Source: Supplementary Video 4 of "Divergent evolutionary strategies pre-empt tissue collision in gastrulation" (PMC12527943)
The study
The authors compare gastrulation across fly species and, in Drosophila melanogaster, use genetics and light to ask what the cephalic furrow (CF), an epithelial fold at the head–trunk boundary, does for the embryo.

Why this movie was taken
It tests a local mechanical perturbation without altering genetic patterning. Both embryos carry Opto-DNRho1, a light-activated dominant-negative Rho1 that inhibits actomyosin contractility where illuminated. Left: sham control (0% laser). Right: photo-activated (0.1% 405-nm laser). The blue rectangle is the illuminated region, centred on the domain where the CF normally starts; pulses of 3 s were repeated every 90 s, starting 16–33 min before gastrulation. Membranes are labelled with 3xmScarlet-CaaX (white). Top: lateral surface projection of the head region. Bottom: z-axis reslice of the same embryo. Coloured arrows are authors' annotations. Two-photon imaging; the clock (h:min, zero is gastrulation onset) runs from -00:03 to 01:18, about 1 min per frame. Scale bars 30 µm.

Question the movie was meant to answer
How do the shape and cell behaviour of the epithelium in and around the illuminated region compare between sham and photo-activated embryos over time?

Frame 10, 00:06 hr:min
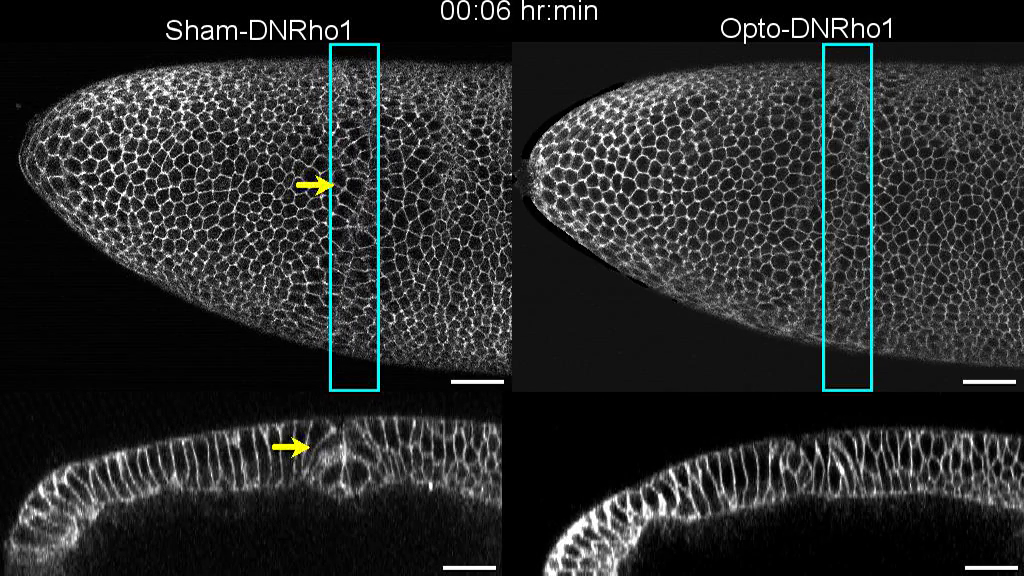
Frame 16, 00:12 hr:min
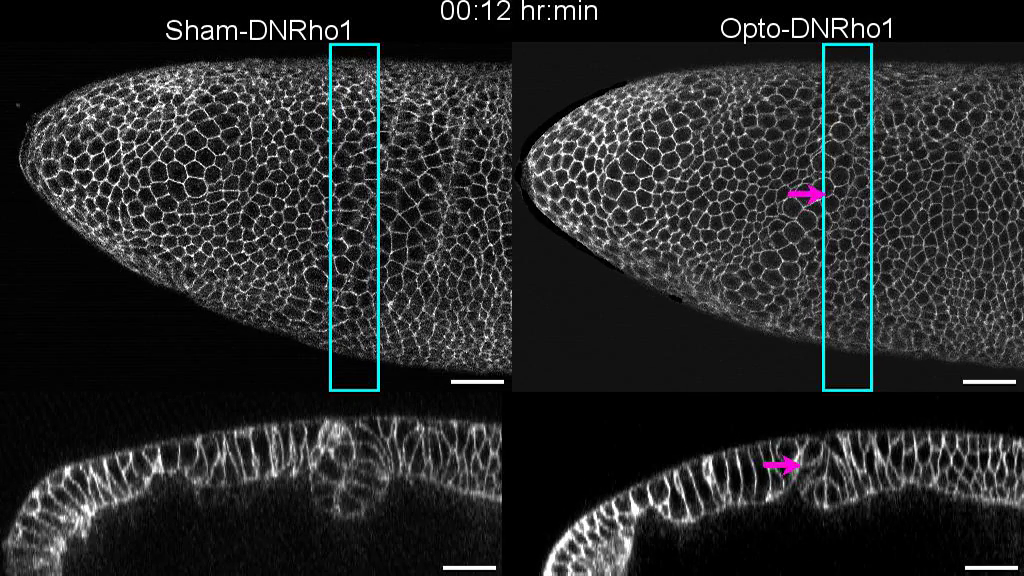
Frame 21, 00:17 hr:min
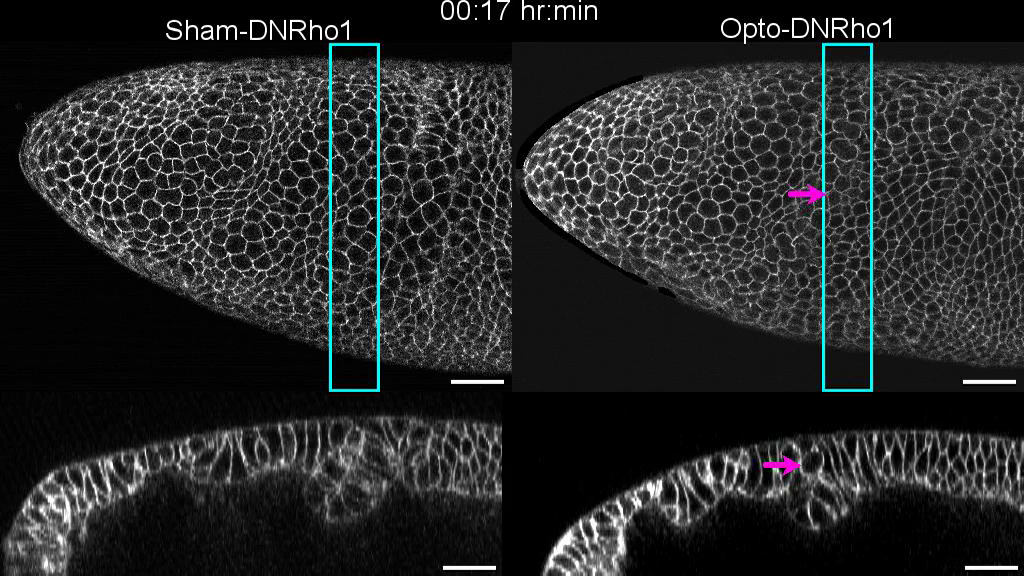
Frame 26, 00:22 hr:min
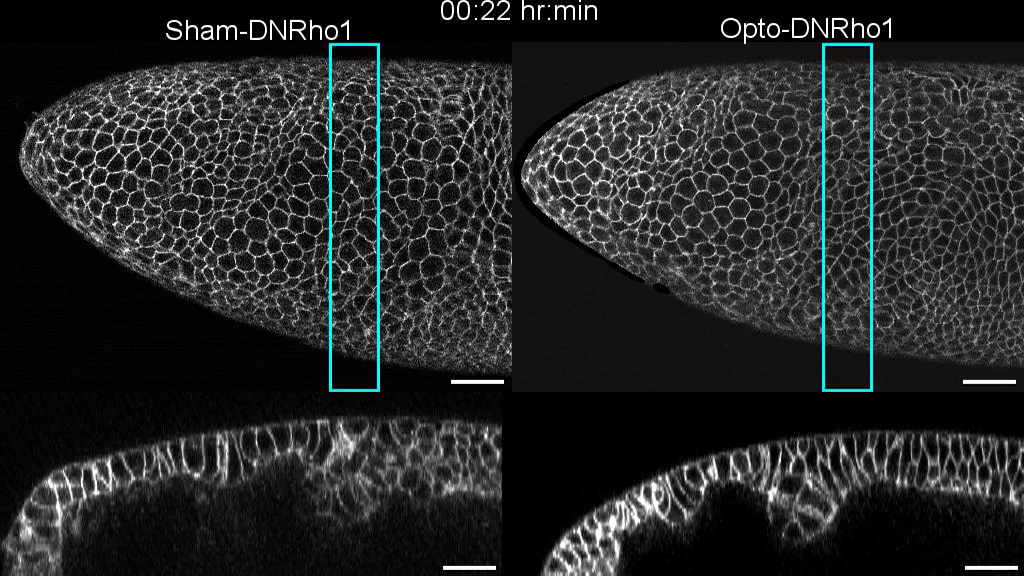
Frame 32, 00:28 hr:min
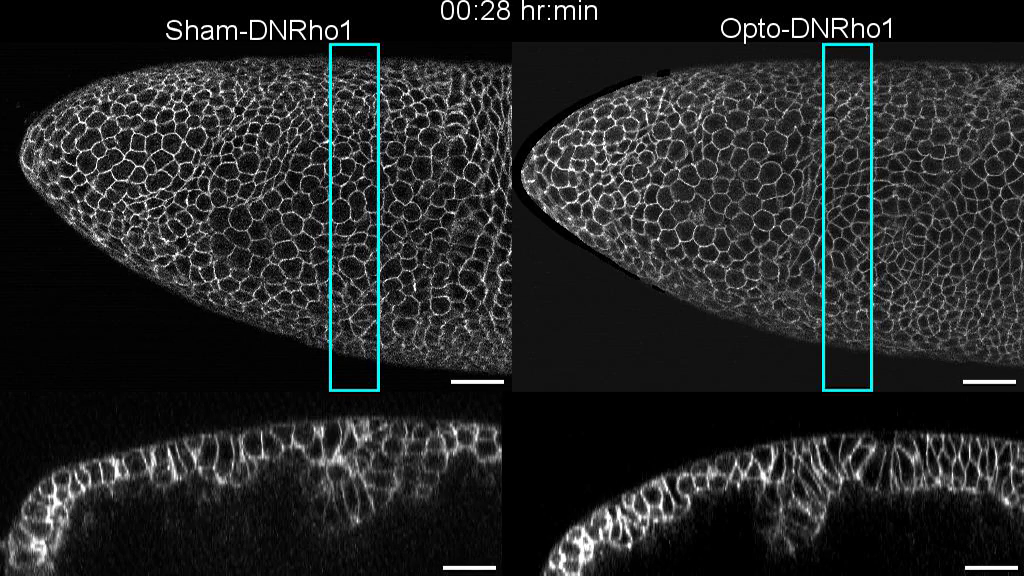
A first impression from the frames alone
Without timely initiation, the sheet still internalizes a lobe of about sham depth, several minutes late and without an open cleft. At frame 10 only the sham has sunken cells. The photo-activated lobe starts around frame 12, deepens by frame 21 and is two-walled by about frame 24. Trunk cells move headward while head cells just ahead hardly move (notes 2-6). Inference: compression from outside the band is the better reading, and it occurs with cell fate presumably intact. Residual Rho1 activity could also give a weak, late furrow. The movie has no force or myosin readout.

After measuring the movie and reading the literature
A late fold replaces the blocked head furrow
In one fly embryo where light stopped the head furrow from starting on time, the cell sheet still sank inward some minutes later beside dividing cells and matched the one control embryo's depth by about 26 minutes; the late fold itself is already reported by the authors.

What could not be tested comes first: nobody, in what I read, has blocked mitosis or germband extension in the opto embryos or imaged myosin in their lobe cells. The cause is therefore inferred, and my numbers come from one opto and one sham embryo.

The fold is real. In sham, cells shorten at gastrulation onset and form a two-walled pocket by about frame 12. In opto the sheet is flat at frame 8; a cell rounds at frame 9, a notch follows by frame 12, and the cells behind it sink. The opto fold lags 2-9 minutes up to 25 um prominence, then catches up, with depth 61.7 against 61.1 um at frame 30. The sham trace later becomes deeper, and the missing cleft does not separate them.

Closing differs. In opto the trunk supplies about 14 of 22 um by frame 30, and in sham the head supplies it. This contrast is imperfect: sham trunk also moves headward briefly, and in the opto reslice the head drifts headward rather than tailward. From frame 10 to 14 the opto bulge grows without net closing in either track, but mostly because its flanks thin; the lobe itself descends 2.5 um. So the proposed refuter is weakly met, and rounding is a plausible seed.

Residual Rho1 remains open: 2 of 3 rounded cells followed inside the band cleave and one is lost. These are surface cells, not lobe cells. Against it, late folds also form in eve1KO and btd RNAi, on 2 of 2 sides of one bilateral opto embryo, and are small and late with stg or khft. I put compression-driven buckling at about 80%.

The source paper already says this. It names the lobe head-trunk buckling, plots its delay in 6 opto embryos (Fig. 2g), shows MD2 rounding at its onset (Extended Data Fig. 5a), notes the trunk moving in as it deepens, and tests mitosis and germband extension in btd RNAi. The companion study concludes likewise in mutants. Left unprinted, as far as I read, are the opto-sham depth match, the feeding contrast and in-band cleavage, each from one embryo. Fig. 4 and Extended Data Fig. 7, on bilateral opto embryos, were not opened as images. The finding is ordinary: it is the main point of this movie.

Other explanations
(1) Weak, late furrow from residual Rho1 in lit cells: about 15% as main cause. For: of 3 large rounded cells followed inside the band from frames 15-16, 2 cleave (frames 21-23) and 1 is lost from view; cytokinesis needs Rho1 (established knowledge), so block is probably not total; the lobe later drifts out of the band. Limits: the cleaving cells lie at the surface above the arrow, not in the lobe; cleavage is judged by eye from membranes; lobe-cell Rho1 or myosin is untested. Against: no initiator shortening at gastrulation onset; similar late folds in eve1KO and btd RNAi; complete block of ventral apical constriction in the authors' benchmark.
(2) Mitotic rounding alone: about 5%. For: it comes first. Against: khft and germband cauterisation prevent head-trunk buckling in mutants, though late small mitotic bulges remain in khft.
(3) Artefact: under 2%. No splice in frame differences; surface and reslice agree on trunk motion.
(4) Light damage: unlikely; band cells look intact and some divide. But the line has high background lethality.

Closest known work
PMC12527943 (opened, source): nearest; same embryos, same fold, same interpretation. Left over: opto-against-sham depth over time, head-fed versus trunk-fed closing, and in-band cleavage, each n = 1 embryo.
PMC12527948 (opened, companion study): ectopic folds in btd/eve mutants; cells beside mitotic domains fold first; mitosis and germband extension both needed; differs in using mutants, with folds shallower than the heterozygote furrow (52.5 vs 71.6 um in btd, 42.1 vs 59.0 in eve).
PMC8896829 (opened): Opto-Rho1DN in the ventral furrow; late-stage folding continues without myosin, ectoderm compression proposed; a different fold.
PMC10602173 and PMC9187723: search listing only.

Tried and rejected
Early prominence as active shortening: rejected, mostly flank thinning. A local phase lasting to frame 17: narrowed to frames 10-14 because the reslice disagrees after that. Early raw thickness as depth: sham trace includes yolk-side haze. Apical dip as cleft measure: too noisy. Automatic contours on MOESM9: failed on yolk signal. First reslice-flow script crashed, rerun with a shift check; sham posterior columns discarded. Search for rounding-triggered invagination found nothing closer.

